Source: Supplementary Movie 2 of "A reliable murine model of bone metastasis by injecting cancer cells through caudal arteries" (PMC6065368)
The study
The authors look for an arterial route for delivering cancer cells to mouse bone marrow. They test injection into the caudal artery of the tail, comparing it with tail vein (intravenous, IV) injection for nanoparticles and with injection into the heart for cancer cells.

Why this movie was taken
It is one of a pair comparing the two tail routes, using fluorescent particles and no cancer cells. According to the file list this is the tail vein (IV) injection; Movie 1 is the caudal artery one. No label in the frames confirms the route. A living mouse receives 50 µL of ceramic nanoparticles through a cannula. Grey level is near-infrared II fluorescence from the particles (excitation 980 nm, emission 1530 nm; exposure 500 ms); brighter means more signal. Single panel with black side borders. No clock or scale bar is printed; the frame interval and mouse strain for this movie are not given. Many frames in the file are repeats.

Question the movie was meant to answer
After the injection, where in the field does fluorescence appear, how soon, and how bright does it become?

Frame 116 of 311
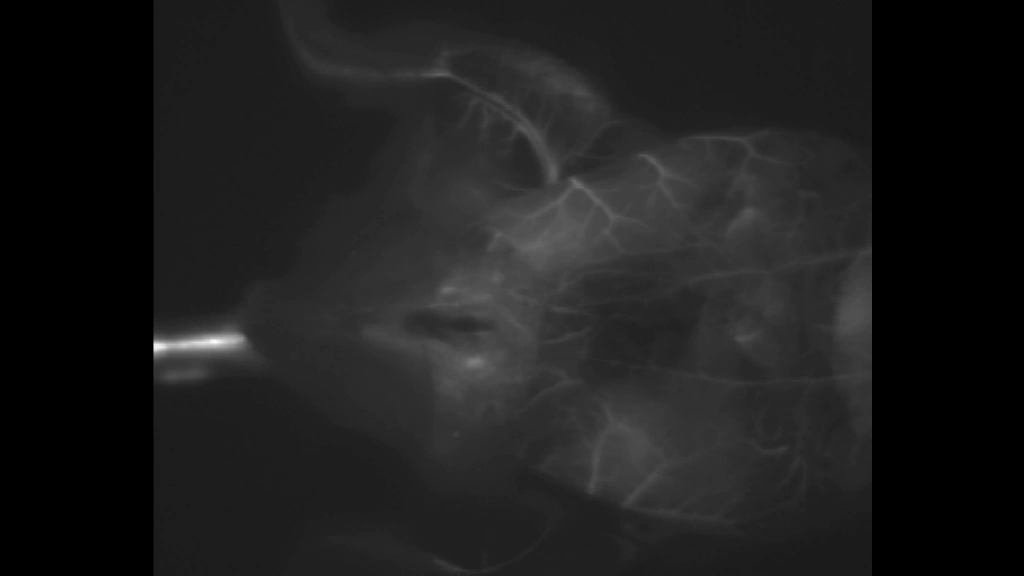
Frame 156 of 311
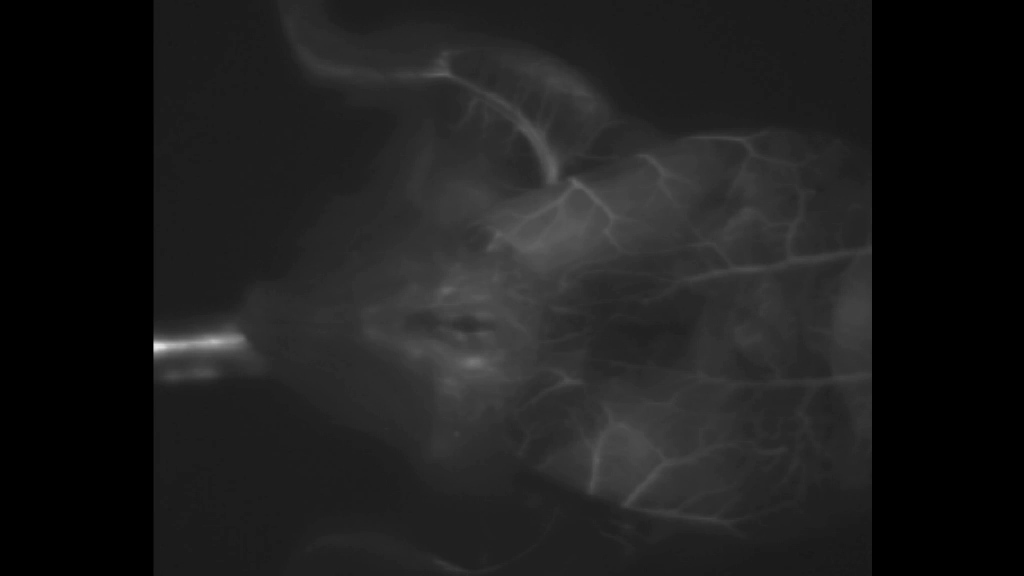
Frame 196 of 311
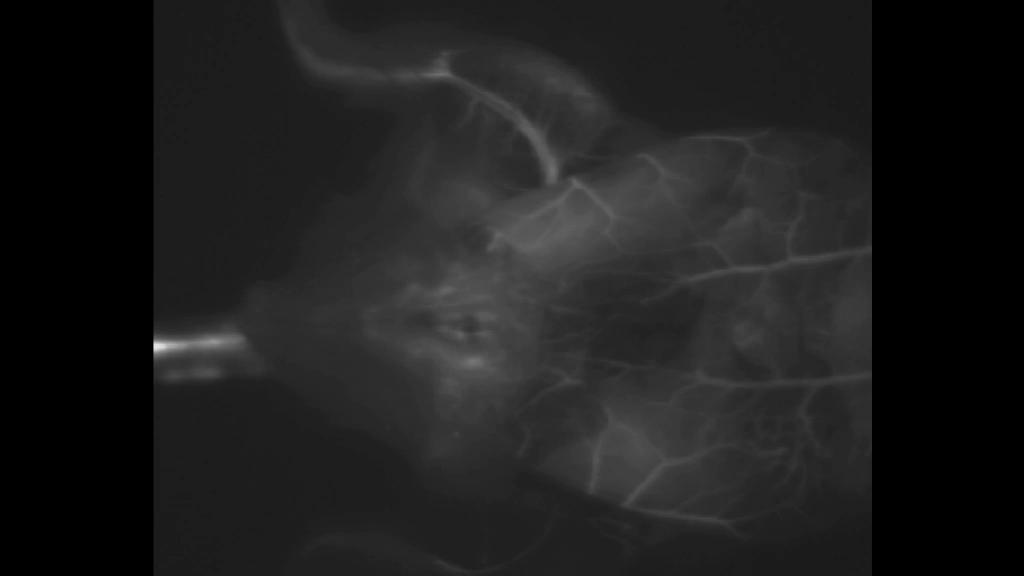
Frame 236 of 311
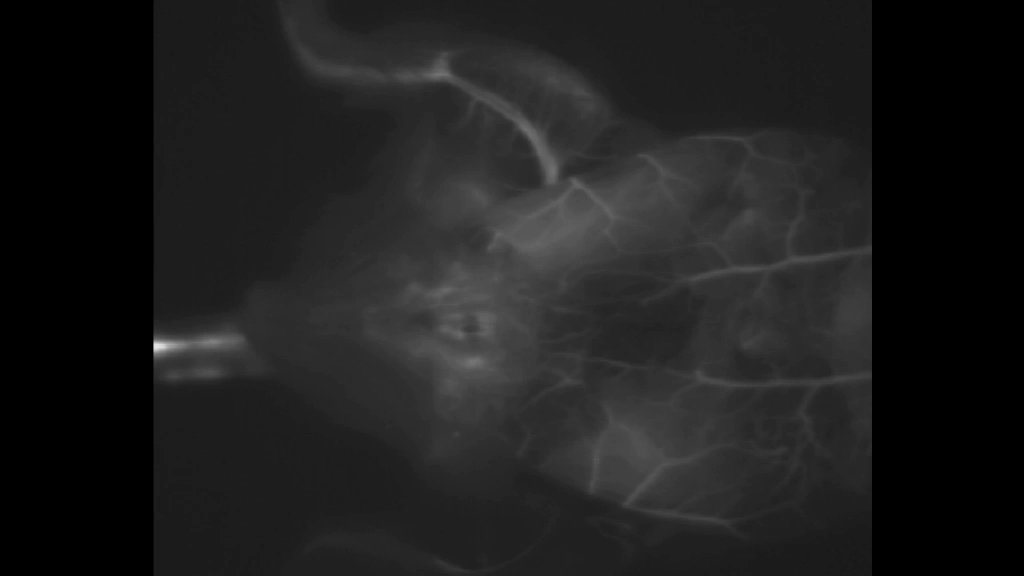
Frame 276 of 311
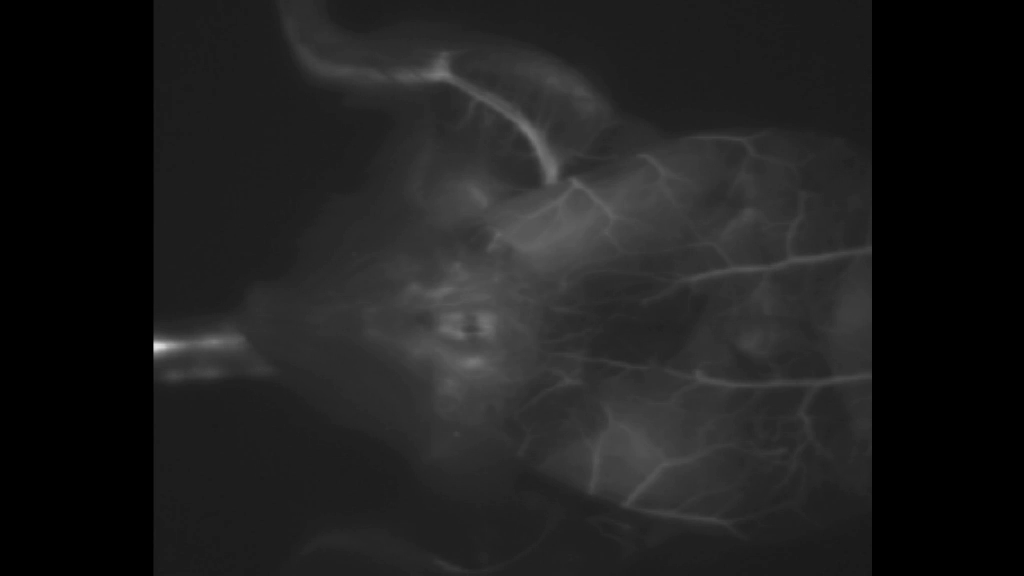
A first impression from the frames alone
The tail vessel clears from the rump end while the upstream, injection side stays bright. Frames: the column is bright along its whole visible length at 27–88, but by 236–306 only the injection-side segment remains intense and the rump-side stretch has dimmed. Established: clean blood flushing a vein toward the heart should clear the upstream part first. Inference: the reverse order suggests a continuing source upstream (slow injection, cannula dead volume, particles on the wall or in a clot, or perivascular leakage) with clean tributary blood diluting the column near the rump. Such a trickle could feed the late venous rise and would blur the effective injection time. An injected artery with forward flow restored toward the tail tip would also clear the rump end first, which matters because no label confirms the route.

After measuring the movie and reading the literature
Injected tail vein clears from the body end
After fluorescent particles are injected into one mouse's tail vein, the stretch nearest the body loses brightness first while a short stretch on the injection side stays bright; the cause is untested, but held-up particles diluted by clear blood nearer the body would explain it.

The cause cannot be tested in this movie: neither the cannula nor the vessel wall is in view, and there is one animal. What can be measured is the order of fading, and it is real.

When a dose is pushed into a tail vein, blood arriving from the tip should wash the vein clean from the injection side toward the body. Here the opposite happens. Of 16 positions along the tail, the 3 nearest the injection side keep 89-92% of their brightness, 3 are in between, and the 10 nearer the rump fall to 25-32%. The change is a step rather than a gradual slope. Clearing begins at the rump near sample 23 and reaches positions toward the tip later. Restricting the test to nine evenly faded positions leaves the order intact, and a simulated uniform fade does not give it. Saturation, motion and display do not explain it. Earlier on, however, the injection side had dimmed somewhat while the rump end was still brightening.

The most likely cause, by inference, is near-stagnant fluid on the injection side, diluted by clear blood from branches near the rump. The leg vessel supports this: at 5 of 5 sites a pulse peaks at sample 14-15 and falls, while the tail is still full. Strong delivery had ended, so a bright tail does not mean continuing fast injection. A second streak in the tail then creeps slowly toward the body, and points behind the clearing end brighten briefly. Not all evidence agrees. Only 2 of 6 body regions show the fall clearly, and all five leg sites rise again late, which a continuing trickle could also produce. Stuck or leaked particles also remain possible.

Arterial injection is unlikely, since tissue lights about five samples after the tail here and one to two in the arterial movie. But the order alone cannot tell the routes apart: the arterial movie fades rump-first along one side, mixed along the other, with no bright stub.

The source paper does not discuss this. Its only figure of the experiment, Fig. 1b, stops at 5 s, before the fade, and the supplements hold nothing on it. Retention itself is known: in rats, labelled cells held in the tail were most concentrated at the injection site and fell rapidly toward the base, and an MRI study flushes to avoid retention. What is left as new is a short film of the clearing order in one mouse. Practically, dose and timing in this comparison are less certain than one 50 µL bolus implies; filming the cannula and whole tail with a saline flush would decide between pocket and trickle.

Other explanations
(a) Continuing weak source upstream (slow injection or cannula dead volume), diluted by tributaries: ~25%. For: stub stays at ~0.9; late rise in 5 of 5 leg sites. Against: not required, since the cleared stretch ends near circulating level and the leg bolus was over by sample ~20. Not excluded.
(b) Particles stuck on wall or clot, or leaked beside the vein: ~13% as sole cause; may overlap with the pocket. For: bright, nearly immobile stub, constant width ~5 px. Against: x=167-179 keeps eroding, and no broadening.
(c) Injected artery, forward flow toward the tip: ~4%. For: Movie 1's artery clears rump-first on one side. Against: here tissue lights from sample 10, five samples after the tail; in Movie 1 one to two samples after; the second streak moves rumpward. One movie per route.
(d) Display, saturation, motion or repeated frames: ~3%; tested and rejected.

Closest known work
Nearest: PMC2009345 (opened), van den Brenk 1975: labelled tumour cells injected in rat tail veins are partly held in the tail and leave slowly; after brief arrest of outflow, 1 cm segments taken 45 min later were highest at the injection site and fell rapidly toward the base; massage or saline freed cells. Same: most material on the injection side, little near the body. Left as new: only the filmed rump-first order over seconds, in a mouse, with nanoparticles and no deliberate arrest, in one animal.
PMC4635168 (opened): leakage in over 50% of rat tail injections, never above 20% of dose.
PMC4465700 (opened): flushes PBS after contrast to avoid retention at the injection site.
PMC8636567 (opened): marker contaminates later samples from the injection cannula despite flushing.
PMC7970902 (opened): names paravenous injection and residual activity as problems.

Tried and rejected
Uniform fade with measured noise: cannot give the order. Bias from unfinished fading near the stub: order holds without it. Display exponents, saturation, motion: rejected. A first automatic search for the stub edge returned no values, replaced by fixed-level crossings. Exponential fits unstable in the stub; no plateau claimed there. Late jump of the second-streak front (samples 55-57) not used. My first claim that tissue in general showed the end of delivery was too wide: only 2 of 6 regions do; replaced by the leg-vessel test (5 of 5 sites). Literature searches in checks gave no film of the order.

